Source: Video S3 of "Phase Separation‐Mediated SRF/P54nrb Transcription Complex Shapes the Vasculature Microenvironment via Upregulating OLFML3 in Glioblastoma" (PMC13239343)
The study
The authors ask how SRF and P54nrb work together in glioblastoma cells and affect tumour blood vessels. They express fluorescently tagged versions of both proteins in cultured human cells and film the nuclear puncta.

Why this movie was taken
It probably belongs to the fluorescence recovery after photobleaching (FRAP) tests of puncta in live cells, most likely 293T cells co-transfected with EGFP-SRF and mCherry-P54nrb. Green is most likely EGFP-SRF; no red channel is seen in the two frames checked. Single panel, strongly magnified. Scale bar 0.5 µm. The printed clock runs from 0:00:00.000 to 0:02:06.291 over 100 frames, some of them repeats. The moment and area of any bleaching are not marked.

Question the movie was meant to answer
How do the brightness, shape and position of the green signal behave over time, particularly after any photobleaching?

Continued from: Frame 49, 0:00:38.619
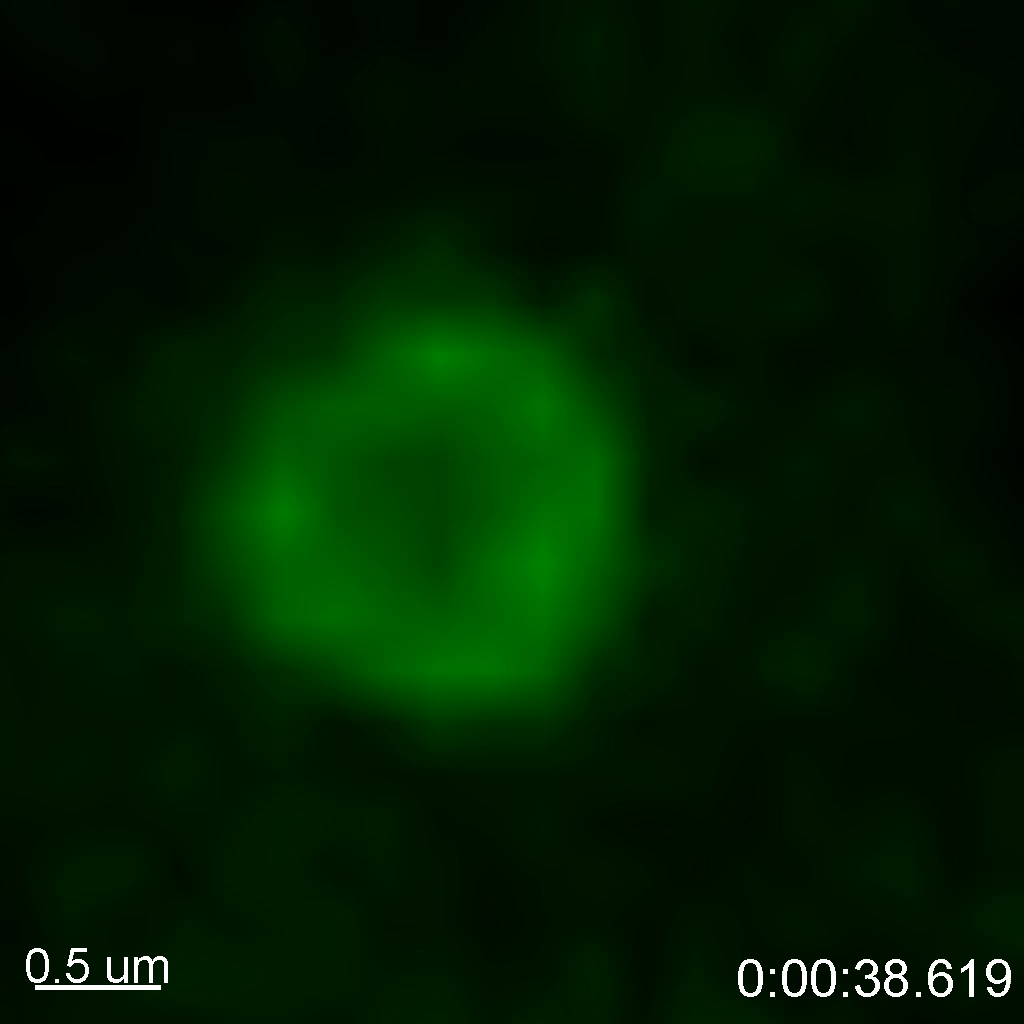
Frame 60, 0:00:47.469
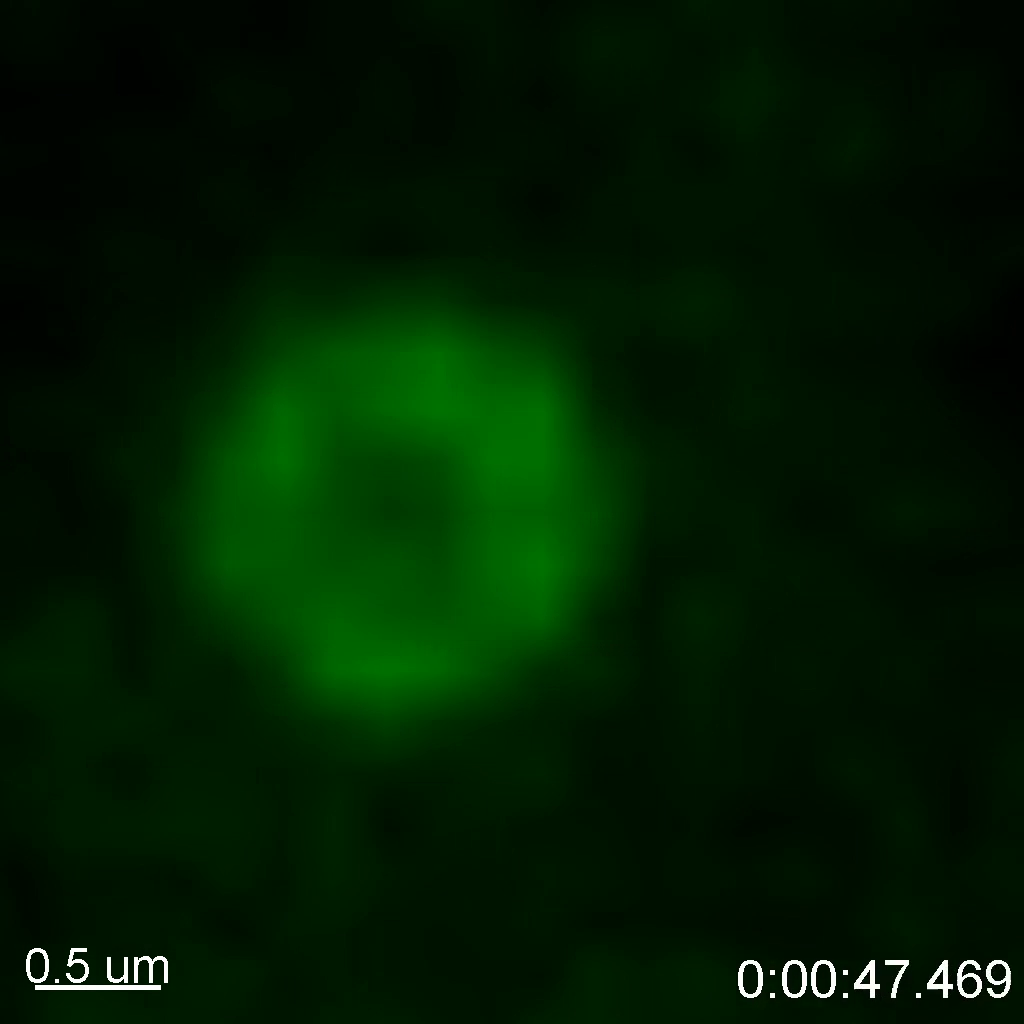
The punctum shows no clear net gain of EGFP-SRF, the probable label, between about 34 and 43 s after the bleach, which supports the near-plateau. The shell ends no brighter than it began, and any slight loss is within the flicker between images. Most SRF able to exchange within tens of seconds has probably done so, and continued swapping of bright for bright molecules would be invisible here. A slower pool could remain dark: in other cells, single-molecule tracking found that some SRF stays on chromatin far longer than the rest. Whether such binding operates in this punctum is a guess.

The core's outline shifts and its contrast weakens near 45.9 s, but it is distinct again by 47.5 s, so it has not filled in. The body keeps its size and stays within about 0.1 µm of its place, as expected of a lasting, confined assembly.

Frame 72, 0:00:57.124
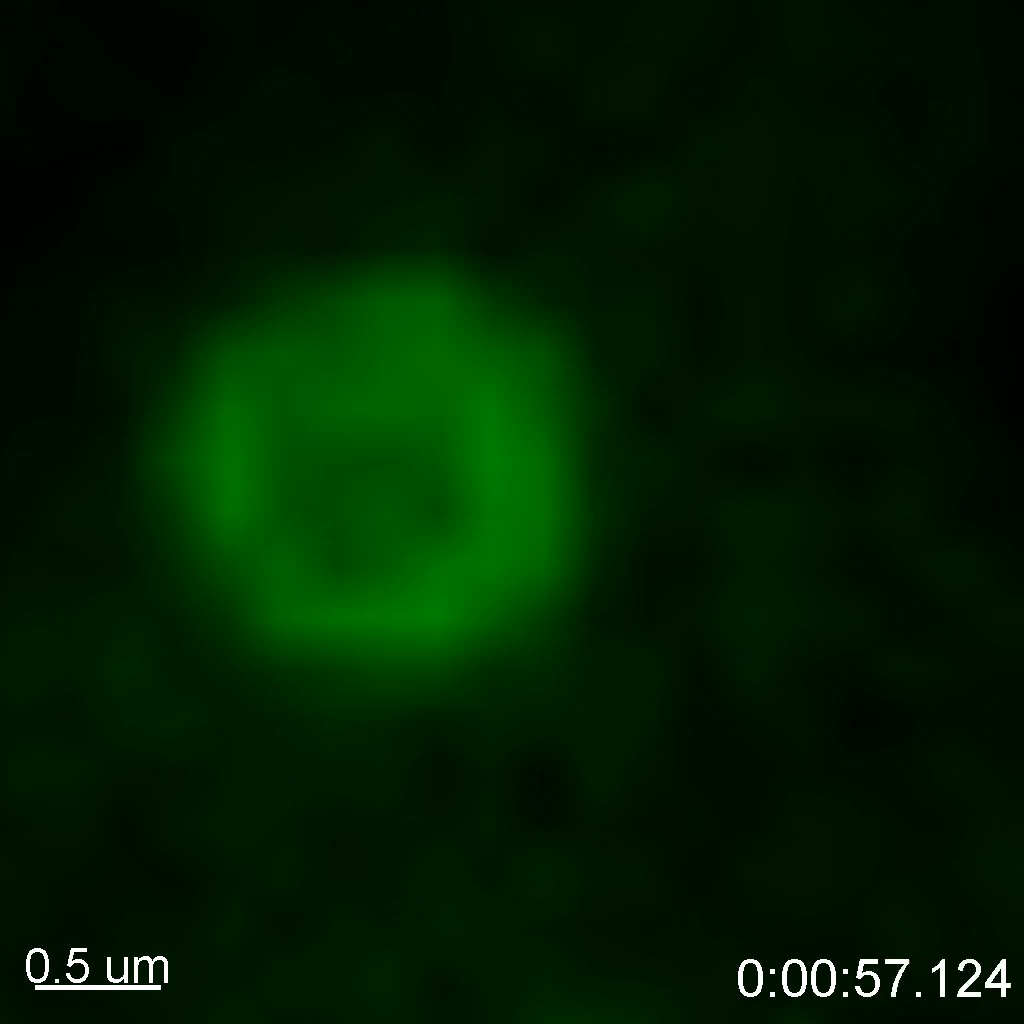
The punctum stays on its near-plateau: EGFP-SRF, the probable label, shows no clear net gain between about 43 and 53 s after the bleach, and the shell's small changes stay within its flicker. SRF entry and exit probably remain close to balanced; the nucleoplasm is also steady, so imaging-induced bleaching is probably small. The core varies, looking shallow near 52.3 and 55.5 s but clearly dim at 53.9 s. It ends less distinct than it began, but this is not yet evidence of filling, and the shell-like organization persists.

The body moves away and back, ending about 0.16 µm from its start while keeping its size. The return takes place in several small steps over the last five seconds, covering almost 0.3 µm. In another movie from this paper, puncta jostle independently by about 0.1 µm over 11 s with little common shift. Local jostling could therefore contribute here, but this excursion is larger than typical in that cell, and with no second body in view a shift of the nucleus or stage cannot be separated from it.

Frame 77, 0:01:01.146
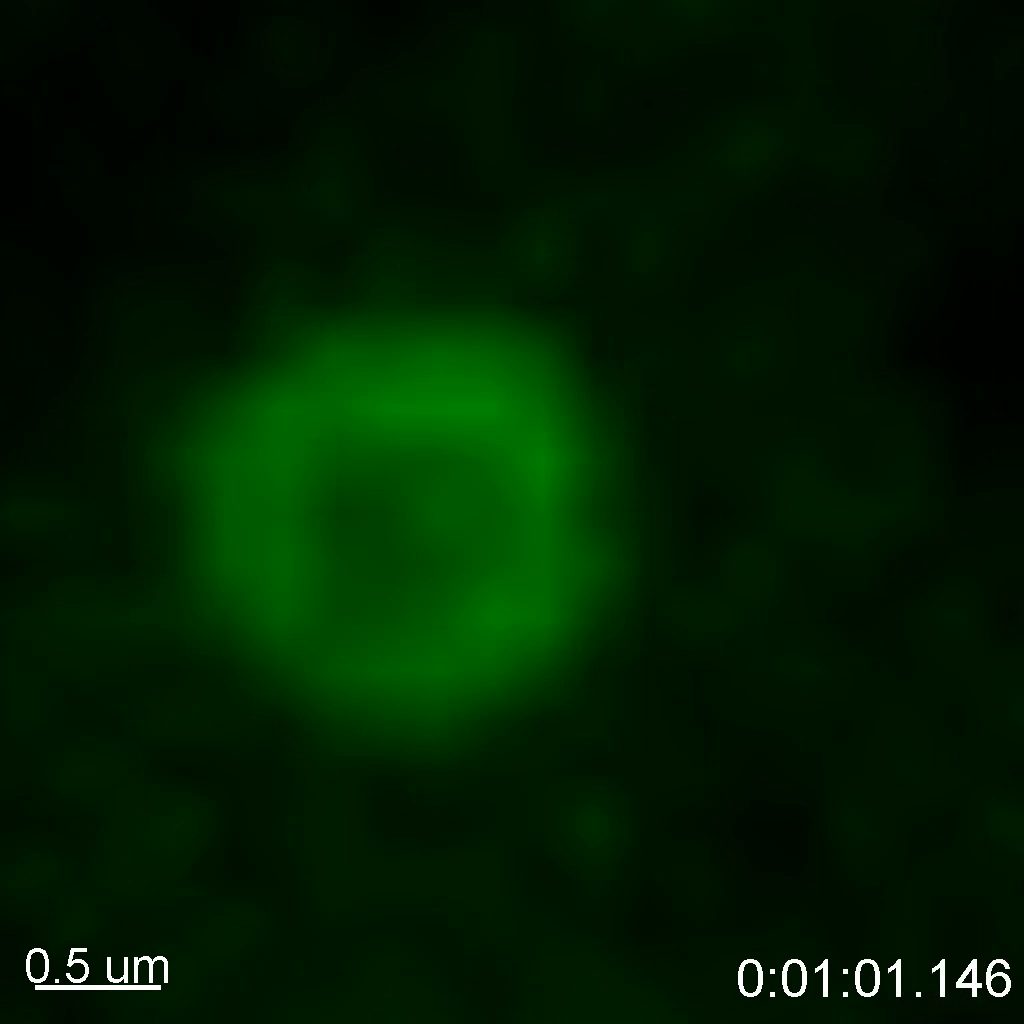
The punctum holds its near-plateau: EGFP-SRF, the probable label, shows no clear net gain about 53 to 57 s after the bleach, with changes in the shell no larger than its flicker. The core is distinct at 58.7 s, irregular at 59.5 s and clearly dim again at 61.1 s, so its weaker contrast at the end of the last interval was not the start of filling. SRF probably remains poorly retained there, or partly excluded.

The shell ends noticeably lopsided, with one flank richer in SRF than the opposite one, in the same general sense as its weak earlier bias. The body shifts again by about 0.17 µm, mostly between 59.5 and 61.1 s. It looks slightly elongated with an uneven edge at 59.5 s, then round again. Movement during the scan or noise could produce that brief distortion, so it is weak evidence for fusion, budding or a liquid-like shape change. The shell survives the shift, so the assembly is carried intact, whether by local jostling within chromatin or by nuclear or stage movement.

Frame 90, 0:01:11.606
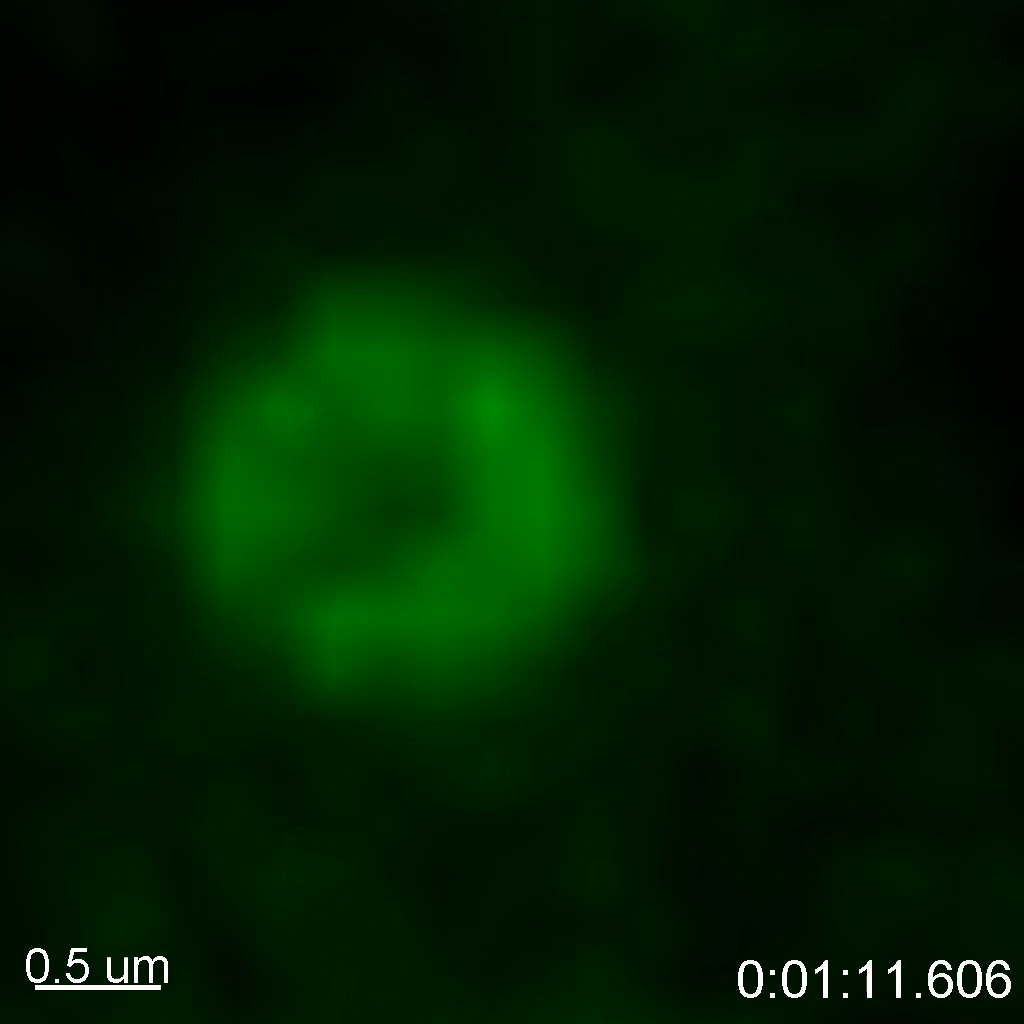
The punctum remains on its near-plateau about 57 to 67 s after the bleach: EGFP-SRF, the probable label, shows no clear net gain, so bright SRF probably still enters and leaves at similar rates. The core swings between shallow, near 64.4 and 67.6 s, and clearly dim, near 65.2 and from 68.4 s, without any trend toward filling, so SRF has not evened out across the body.

The shell is lopsided throughout: averaged over these images, SRF is about 15% above the mean on one flank and about 15% below it on the opposite side. At 71.6 s a dim cleft on the poor side links core and edge. Small patches flicker, but this broad bias recurs in nearly every view and strengthens a weaker one present for tens of seconds. It therefore probably reflects a real unevenness of the shell, or a body tilted so that the imaging plane cuts it unequally. A single cleft does not establish a pore or rupture.

The body drifts one way and back by about 0.1–0.2 µm at nearly constant size, as expected of confined jostling or small nuclear or stage movement, not directed travel.

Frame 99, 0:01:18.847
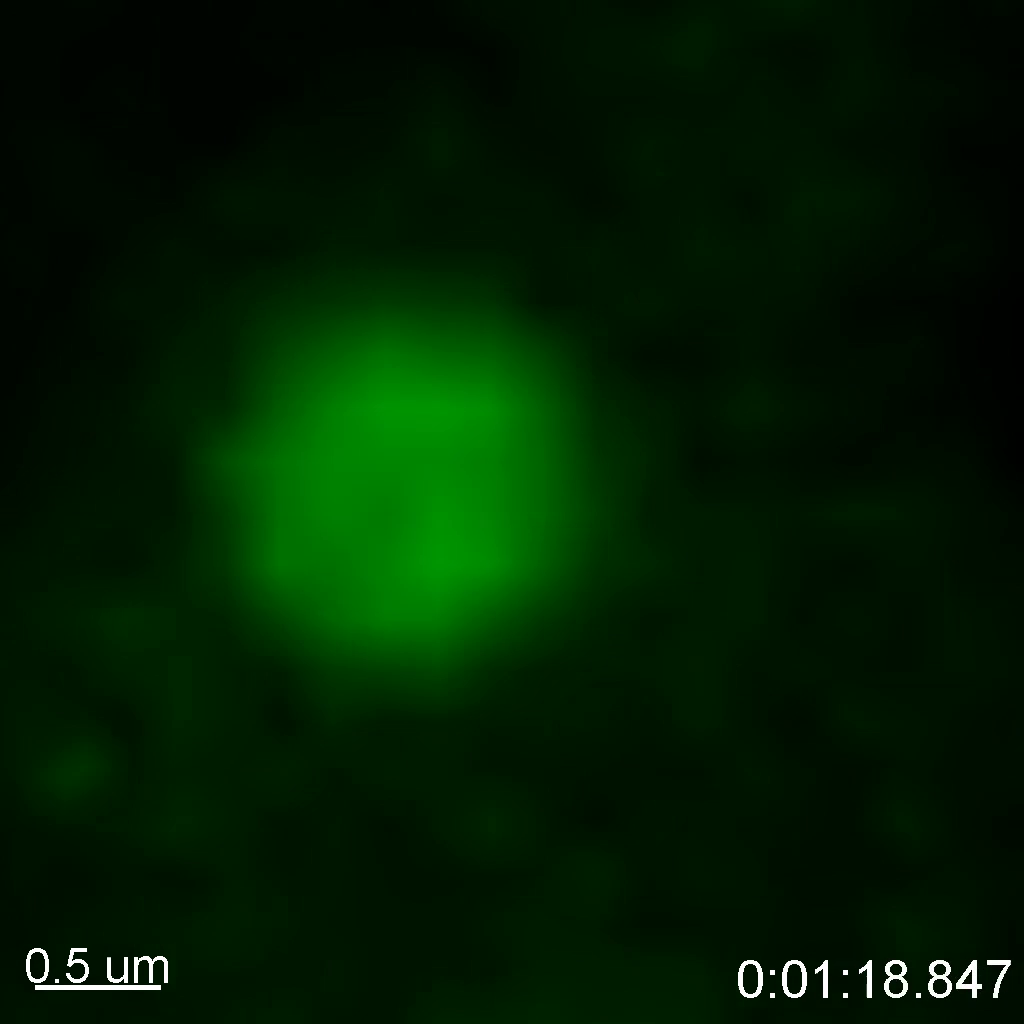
The punctum holds its near-plateau and ring until 77.2 s, about 72 s after the bleach, then abruptly looks different: EGFP-SRF, the probable label, fills the former core, and the body is narrower, about 1.3 instead of 1.5 µm. The change falls between 77.2 and 78.8 s and far exceeds the usual flicker. The centre is now brighter than the earlier ring by about 40% above the nucleoplasm, while the total signal in this plane rises by only about a tenth. The shell's uneven flanks, still visible at 77.2 s, are no longer apparent.

Two explanations remain. The body may have shifted along the optical axis, so that a slice nearer its cap gives a smaller filled disc. The body had already narrowed slightly from about 1.6 µm, and a second bright object that reached the edge of view from about 74.8 to 77.2 s is gone at 78.8 s while a faint nucleoplasmic spot appears elsewhere, as a focus or nuclear shift could produce. But a uniform shell should look dimmer near its cap than at its rim, so this would also require an SRF-richer or less bleached cap. Alternatively the shell collapsed into a compact, filled condensate, which fits the nearly conserved signal but would be very fast. Influx of new SRF after so long near balance is unlikely. A returning ring would favour the focus explanation.

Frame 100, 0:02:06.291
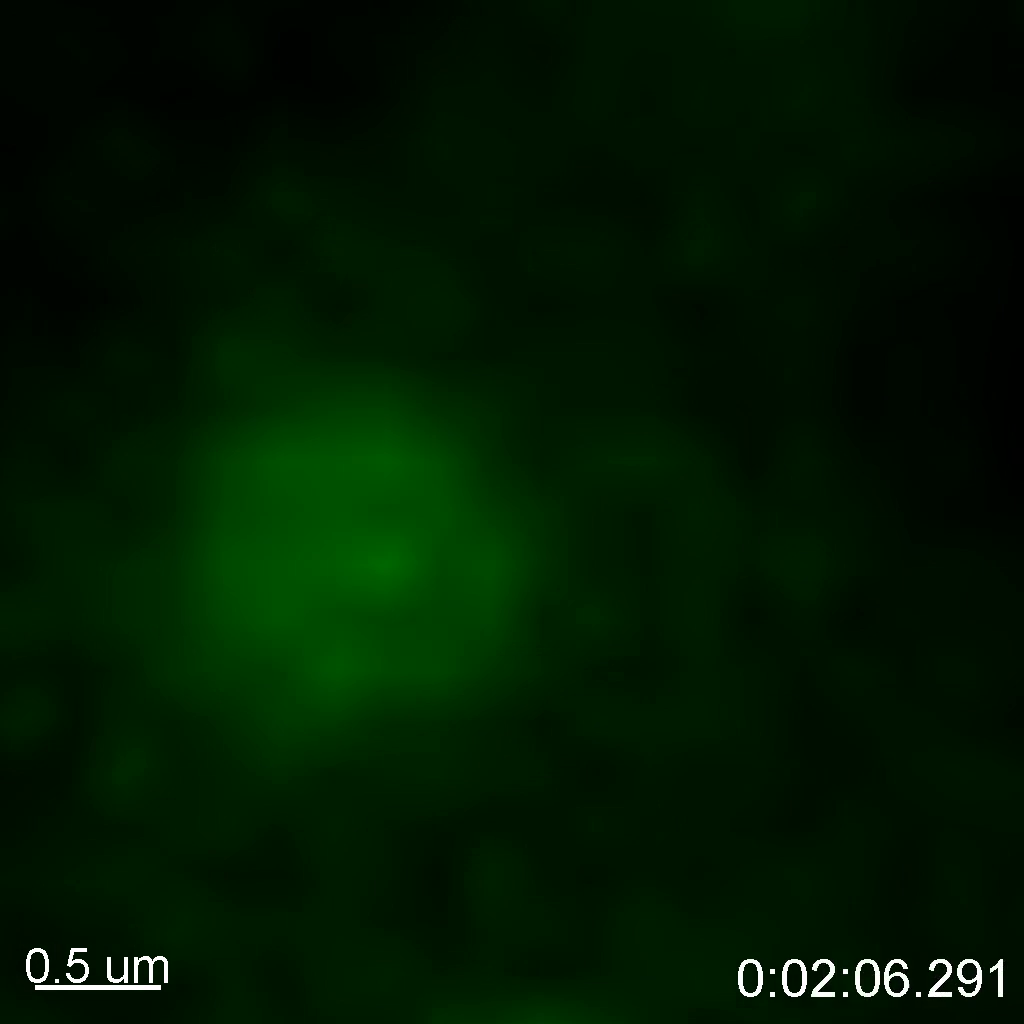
The punctum ends the movie as a dimmer, more diffuse body: about 121 s after the bleach, EGFP-SRF, the probable label, gives about half the total signal in this plane that it gave at 78.8 s, while the outline is still roughly 1.3 µm across. The likeliest cause is that the body has moved along the optical axis, so that only its cap or blur is sampled; its centre also lies about 0.4 µm from its earlier place. Imaging-induced bleaching could add a little, but the nucleoplasm is no dimmer than before, so it is probably not the main cause. True SRF release is possible: the surrounding nucleoplasm has not visibly brightened, but SRF spread through a whole nucleus would be hard to see.

The ring has not returned, only weak, patchy signal brightest near the centre. Collapse into a compact condensate is therefore not excluded, but a body this dim and soft-edged fits defocus better. With 47 s between views, the timing of the loss is unknown. This late drop says little about SRF mobility; the earlier partial recovery and near-plateau remain the better evidence for exchange.

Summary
The nuclear punctum gathers EGFP-SRF (the probable label) into a body about 1.5–1.6 µm across, with a bright shell, a dimmer core and little SRF in the surrounding nucleoplasm. Many weak contacts, perhaps with P54nrb, RNA or DNA, probably hold SRF there while single molecules exchange; none of these partners is visible here. Between 3.2 and 5.6 s the whole body loses about three quarters of its fluorescence above the nucleoplasm, almost certainly through photobleaching, and the nearby nucleoplasm dims by roughly a third. Bright SRF then returns, half of the loss by about 16 s and close to its final level by about 38 s, while the body keeps its size. Fluorescent molecules are therefore probably replacing bleached ones within a lasting assembly. Shell and core refill nearly together, so the ring is rebuilt with its dim core. From about 38 to 77 s the signal stays on a plateau, visibly below its starting brightness; the shell is broadly richer in SRF on one flank, most clearly after 61 s, and the body wanders by 0.1–0.3 µm. Between 77.2 and 78.8 s the ring becomes a smaller, brighter filled disc, and by 126.3 s it is dim and diffuse. The last change is most likely loss of focus; the first is unresolved.

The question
The movie answers this partly. Brightness falls abruptly between 3.2 and 5.6 s, recovers with an apparent half-time of about 7 s and levels off with about three quarters of the lost signal regained. These values come from one punctum on the displayed brightness scale, without a reference region, so they are descriptive only. They support a mobile SRF pool. Because the whole body was bleached, recovery mainly reports exchange with the nucleoplasm, not mixing inside the punctum, and such a recovery cannot by itself separate liquid-like condensation from binding to clustered sites (PMC9758202). Shape stays round and ring-like until 77.2 s. Position wanders, ending about 0.4 µm from its place at 78.8 s. The label and bleach settings are unconfirmed. A companion movie bleaches a punctum in its second, red signal, probably mCherry-P54nrb, which returns over about a minute; its display is clipped, so the extents cannot be compared.

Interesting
1. SRF forms a shell before the bleach (0 s) and rebuilds it afterwards (9.7–77 s), although the core regains a similar share of its own signal. The core therefore exchanges SRF but holds less of it. It may contain another component, as in RNA-binding-deficient TDP-43 shells, whose cores gather Hsp70 while the shell protein stays mobile (PMC12688062); that parallel is a guess. I am fairly confident of the ring, but not of its cause. Three-dimensional super-resolution imaging with P54nrb, RNA, DNA and Hsp70 labels, at near-endogenous SRF levels, would test this.

2. SRF refills over tens of seconds, far slower than free diffusion across this distance, and incompletely. Binding, a surface barrier or a limited unbleached pool could explain it. In neurons, SRF stays on DNA for about 0.2 s, 3 s or 30 s depending on the population (PMC9090491), so long binding could contribute. I am moderately confident that exchange is slow. Half-body and whole-body bleaching, bleach-corrected, plus single-molecule tracking of wild-type and DNA-binding-mutant SRF, would separate these.

3. The ring turns into a brighter filled disc within 1.6 s (77.2–78.8 s). A focus shift fits the vanished neighbouring object and the slight narrowing beforehand, but a uniform shell should not look brighter near its cap, so an uneven or unevenly bleached shell, or collapse into a compact body, must be considered. My confidence in either is low. Fast z-stacks with a nuclear reference marker would distinguish them and show whether the earlier shifts belong to the punctum or the nucleus.

